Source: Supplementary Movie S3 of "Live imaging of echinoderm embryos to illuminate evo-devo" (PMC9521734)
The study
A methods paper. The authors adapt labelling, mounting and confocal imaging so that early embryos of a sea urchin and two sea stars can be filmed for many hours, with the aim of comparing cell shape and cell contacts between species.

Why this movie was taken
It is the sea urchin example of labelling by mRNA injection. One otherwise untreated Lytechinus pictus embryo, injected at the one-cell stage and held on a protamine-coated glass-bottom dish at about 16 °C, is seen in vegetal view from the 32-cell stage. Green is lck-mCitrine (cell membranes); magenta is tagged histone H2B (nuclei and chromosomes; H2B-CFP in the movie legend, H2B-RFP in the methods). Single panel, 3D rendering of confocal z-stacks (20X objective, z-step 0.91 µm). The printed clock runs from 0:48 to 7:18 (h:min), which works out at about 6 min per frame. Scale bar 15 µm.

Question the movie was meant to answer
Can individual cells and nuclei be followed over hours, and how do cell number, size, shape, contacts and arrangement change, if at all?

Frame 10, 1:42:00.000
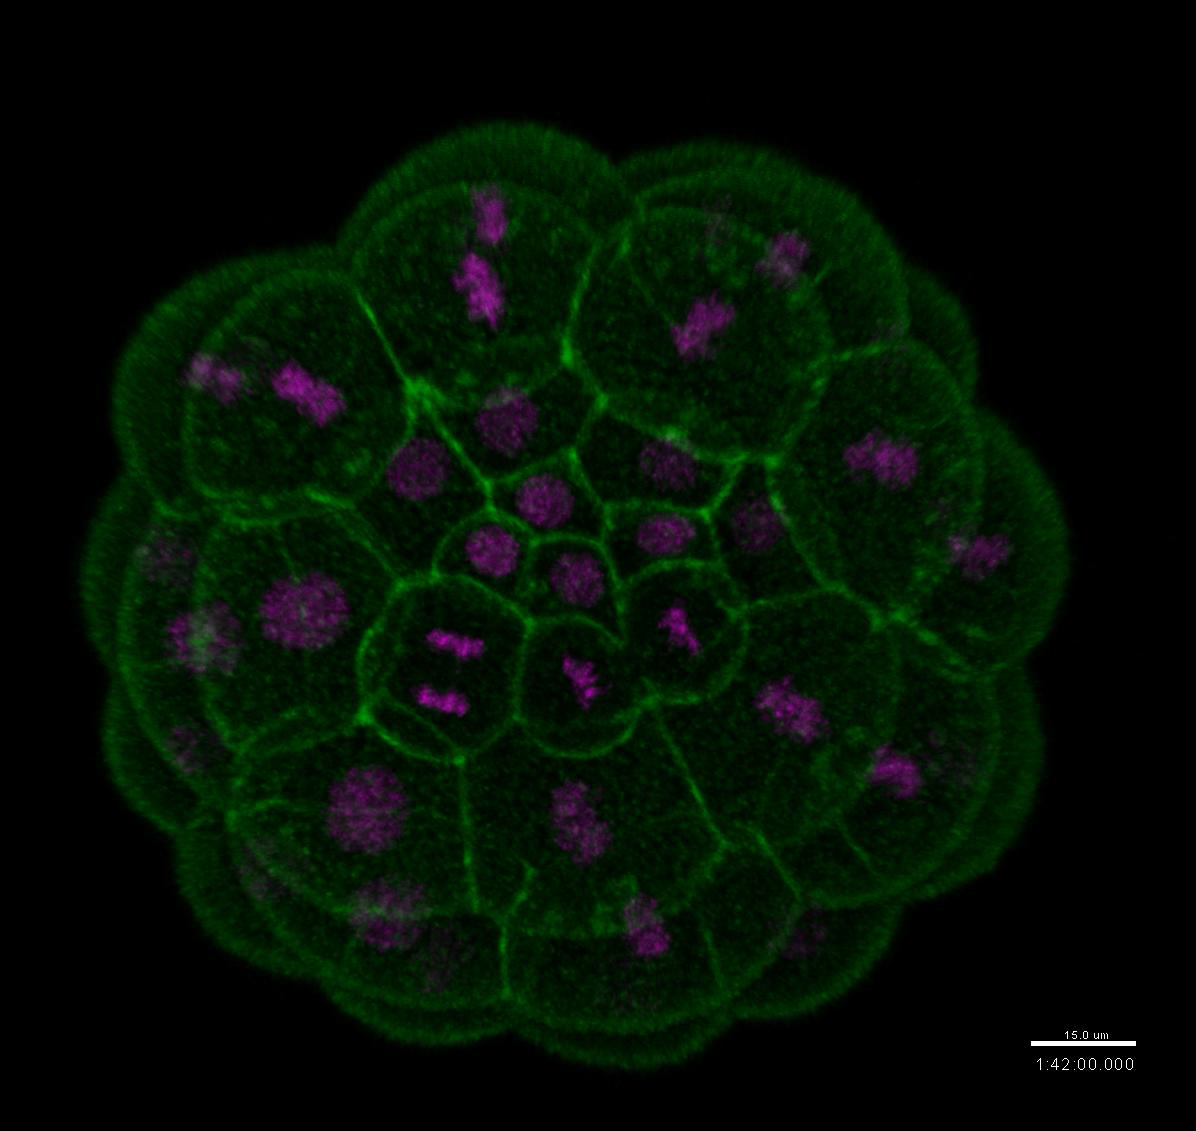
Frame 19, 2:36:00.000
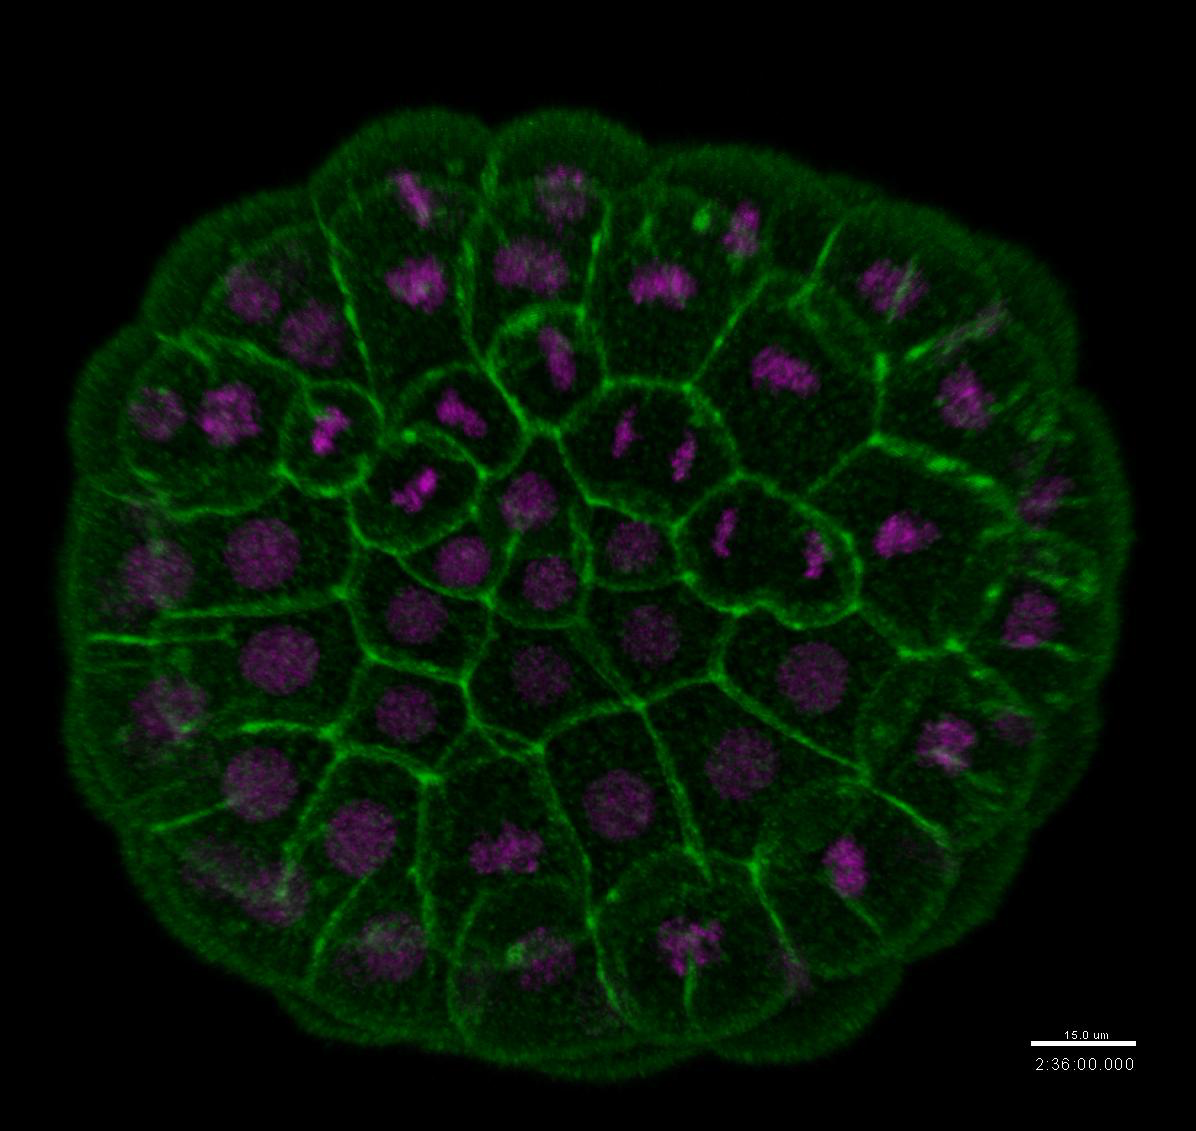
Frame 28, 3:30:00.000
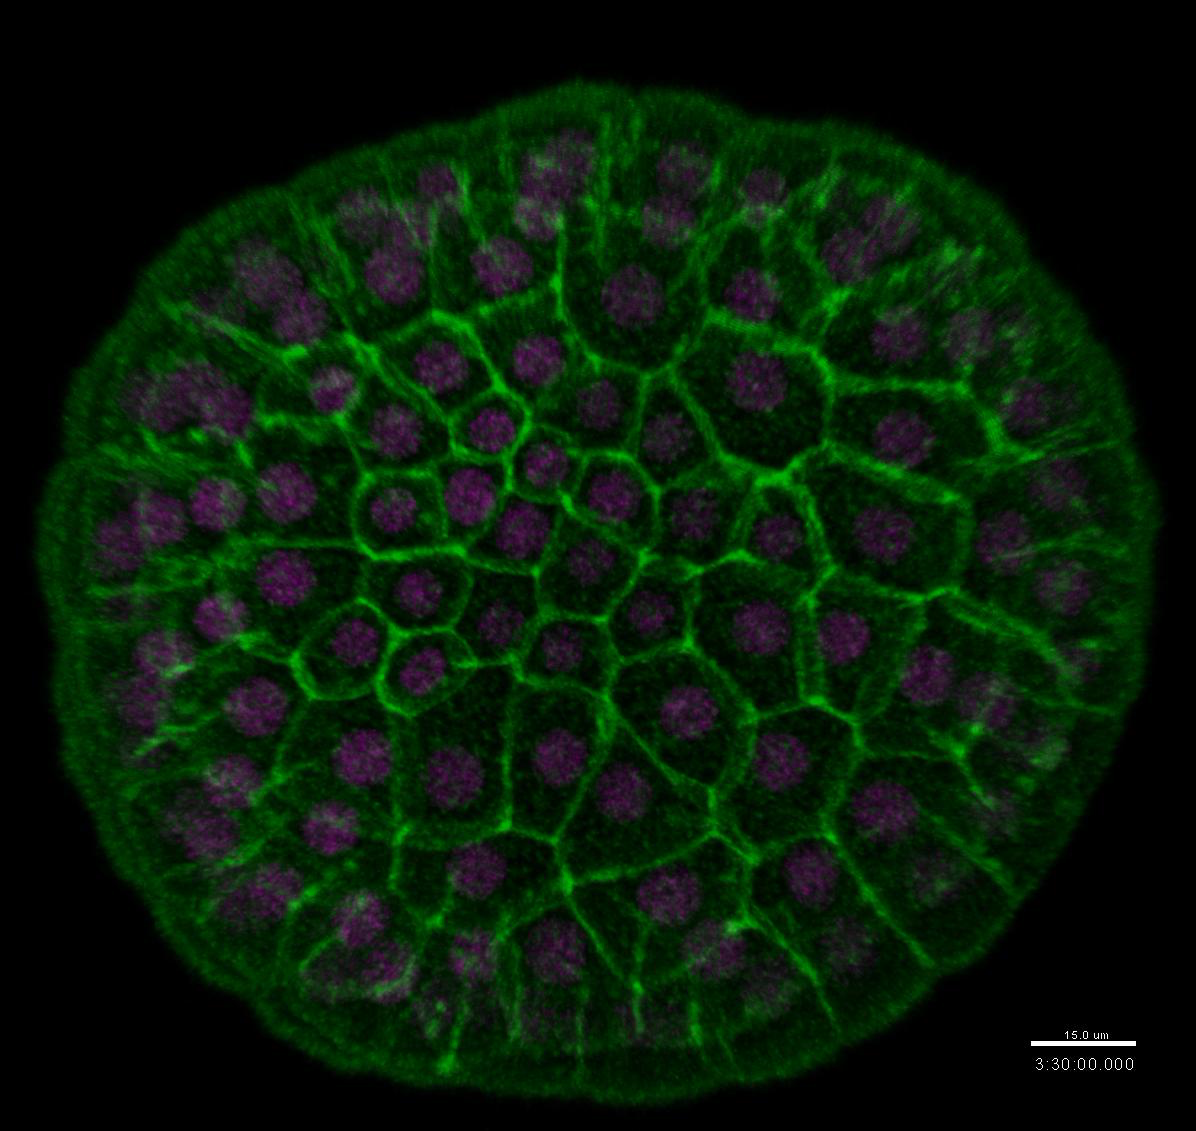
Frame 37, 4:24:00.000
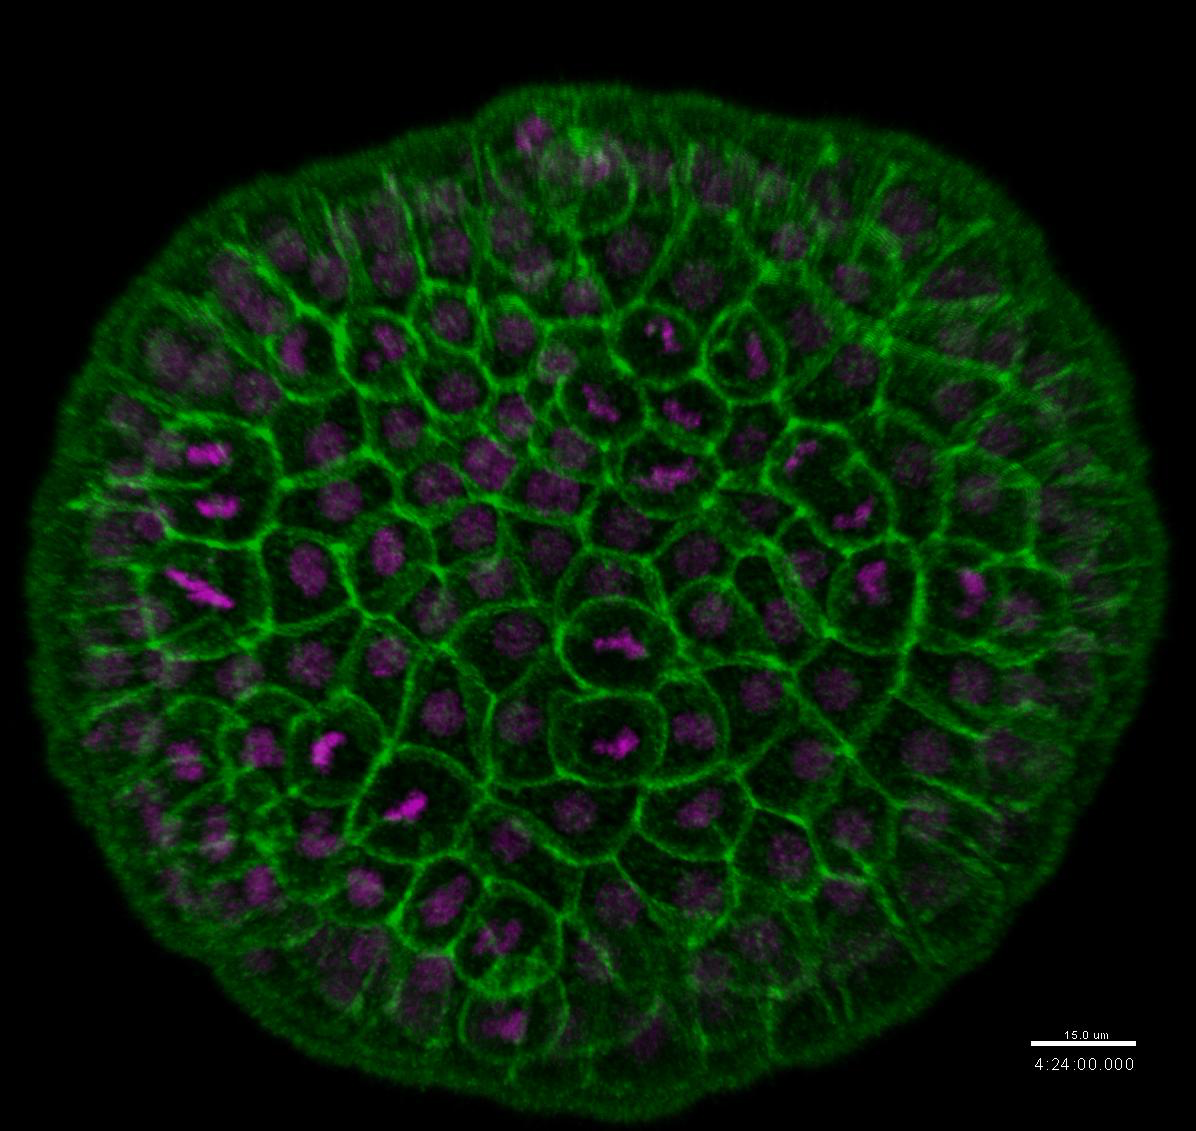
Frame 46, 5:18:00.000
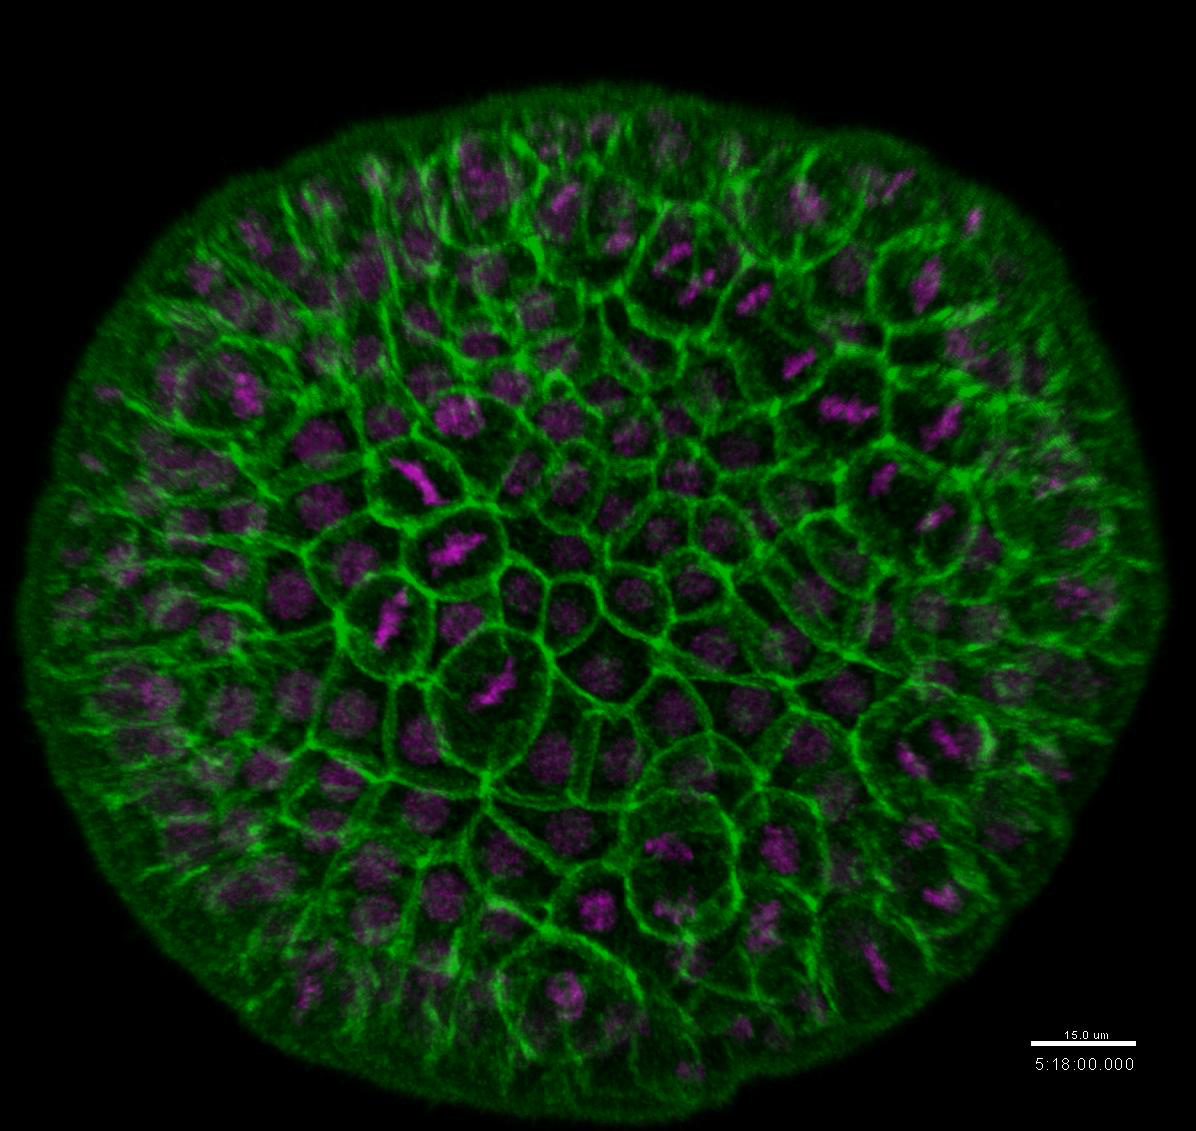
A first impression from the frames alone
A small delay between large micromeres is inherited and grows faster than a simple carried-over offset. Seen by tracking in the notes: two large micromeres lag the other pair by about 18 minutes at 1:24-1:42, their descendants by about 30 minutes near 3:00, and by roughly an hour or more at 4:54-5:48. A passively inherited offset would stay constant. Growth means the late clones also cycle more slowly in later rounds (75-90 minutes, then about two hours, against about 66, then 80-105). Inference: an inherited quantity that sets cycle length, such as cytoplasmic volume, maternal regulator dose or injected mRNA load, could compound the lag; a local signal could too.

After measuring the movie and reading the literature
Slow micromere families fall further behind each division
In one filmed sea urchin embryo, descendants of two of the four large micromeres fell further behind at each division, from about 18 minutes to about an hour, but whether they inherit a slower pace or all cells simply slow with time is not settled.

The cause cannot be settled here: there is one injected embryo, no uninjected control and no 3D volumes, and Video2 ends before large micromeres divide.

Sea urchin micromeres divide unequally into four large micromeres, founders of the larval skeleton, and four small ones. I followed all four large-micromere clones through three divisions, ending with 16 granddaughters.

The first reader's observation holds. Two of the four founders divide about 18 min late. Their descendants are 31 min and then 64 min late, with 4 of 4 daughters and 8 of 8 granddaughters behind every early cell; reading error of one frame does not remove the growth. The slowing is clearest in the last measured cycle, when all 8 late cells took 119-156 min and all 8 early ones 84-108 min. In the cycle before, only the slowest clone, L3, was clearly longer. The late pair is therefore not uniform. The authors' own clone colouring agrees: four cells in the slow clone and about eight in each of the others at 4.25 h.

The small micromeres also divide far apart, at 2:58, 4:36, 4:59 and 5:42, and 4 of 4 follow the order of the nearest large micromere. If these are sisters, the difference predates their separation. Sisterhood is inferred, and chance is between 1 in 4 and 1 in 24.

Two explanations remain. Clones may inherit a pace: with clones as units, the lag exceeds shuffled cycles at p=0.028. Or cycles may lengthen with embryo time, so that any late cell falls further behind: the eight clone cycles rise strictly with birth time, so this is not excluded. Against an embryo-wide clock, the outer ring on the late side stays only one to one and a half frames behind. Slow clones have smaller projected areas, as size-dependent cycles elsewhere would predict, but L4 and L2 break the order at one time point, and small micromeres of similar area differ by hours. Reporter brightness does not follow the order.

The text passages returned do not mention the lag; Figure 5 displays it without comment. In five P. lividus embryos growing asynchrony is known, but daughter cycles were reported independent of mothers. What remains new is the kept clone order in this embryo. A 2011 paper on cell size and the micromere cycle could not be read. The decisive test is 3D lineages and volumes from the 8-cell stage in several uninjected embryos.

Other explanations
1. Shared slowing with embryo time, so a later-born cell always has a longer cycle and a small lag grows by itself. This is not excluded: the eight clone cycles rise strictly with birth time (68, 72, 76, 90, 94, 101, 121, 141 min), so any monotone clock fits perfectly, and clone and birth time are confounded. Against: a linear clock (r 0.95, 2 parameters) leaves residuals up to 12 min, and the curve must be steep, flat, then steep; the outer ring, late by about 1 frame in the lower-left quadrant, stays about 1-1.5 frames late, so an embryo-wide clock should have amplified it (tiers are mixed there); small micromeres born within a few frames of each other divide up to 164 min apart. A micromere-only clock escapes the second point. About 35%; may act together with the main explanation.
2. Injected mRNA load or toxicity. Nuclear H2B signal does not rank with cycle (L1 48, L2 28, L4 28, L3 42; rho -0.2; small micromeres 0.4), but depth affects brightness and no uninjected embryo is available. About 5%.
3. Local cue such as glass contact, light dose or a dorsoventral signal. Fast L1 and slow L3 are neighbours, which argues weakly against a smooth gradient. Not excluded; about 10%.
4. Independent random cycles: disfavoured at clone level only at p=0.028, though sister agreement is tight (0-0.4 frame in round 2). Under 5%.
5. Tracking error: the authors' own 3D clone colouring (Figure 5) shows four cells in the slow clone and about eight in the other three. Under 3% for the main effect.
Probabilities for 1-3 are shares of cause and could overlap.

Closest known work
Nearest opened: PMC5133568 (passages), five digital P. lividus embryos with separate large- and small-micromere groups. Same: cycles lengthen and desynchronise continuously from the 32-cell stage, so growing spread is known. Differs: cells are pooled by type and generation, and it reports that a daughter's cycle does not depend on its mother's. Left as new: clone-by-clone order kept over rounds 2 and 3 in one L. pictus embryo, and the matching order of neighbouring small micromeres.
PMC3511907, Duncan and Whiteley 2011, on cell size and the micromere cleavage cycle (seen as a citation; unavailable; not read): by title probably the closest, and it could remove part of the novelty.
PMC4309120 (passages): C. elegans cycle duration follows a lineage-dependent power law with cell size. Same principle, different founders.
PMC7018508 (passages): inherited size and cycle speed correlate cousin cycles in cultured cells. Same mechanism class, not embryos.
PMC11151110 (abstract only): the larger human 2-cell blastomere divides first.
PMC9380389 (searched for synchrony and cycle terms, no match).

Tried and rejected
Constant carried-over offset: rejected, increments of 13 and 33 min. Reporter brightness as predictor: no relation. Small-micromere area or brightness as predictor of their timing: no relation. Separating clone rate from birth time: failed, fully confounded. Full rank order in round 1: not resolvable. Area segmentation at f3 and f6: distorted by overlying small micromeres (S3 failed, 55 px) and mitotic rounding, so only f15 and f28 used. Nuclear area is confounded by time since division and L3 exceeds L4 at f28, against a simple order. Automatic mitosis detection could not assign clones; used only for the outer ring. No clear fourth round of L1/L2 divisions seen to f64, not tracked. Video2 micromeres seen only to their own division; no timing measured.

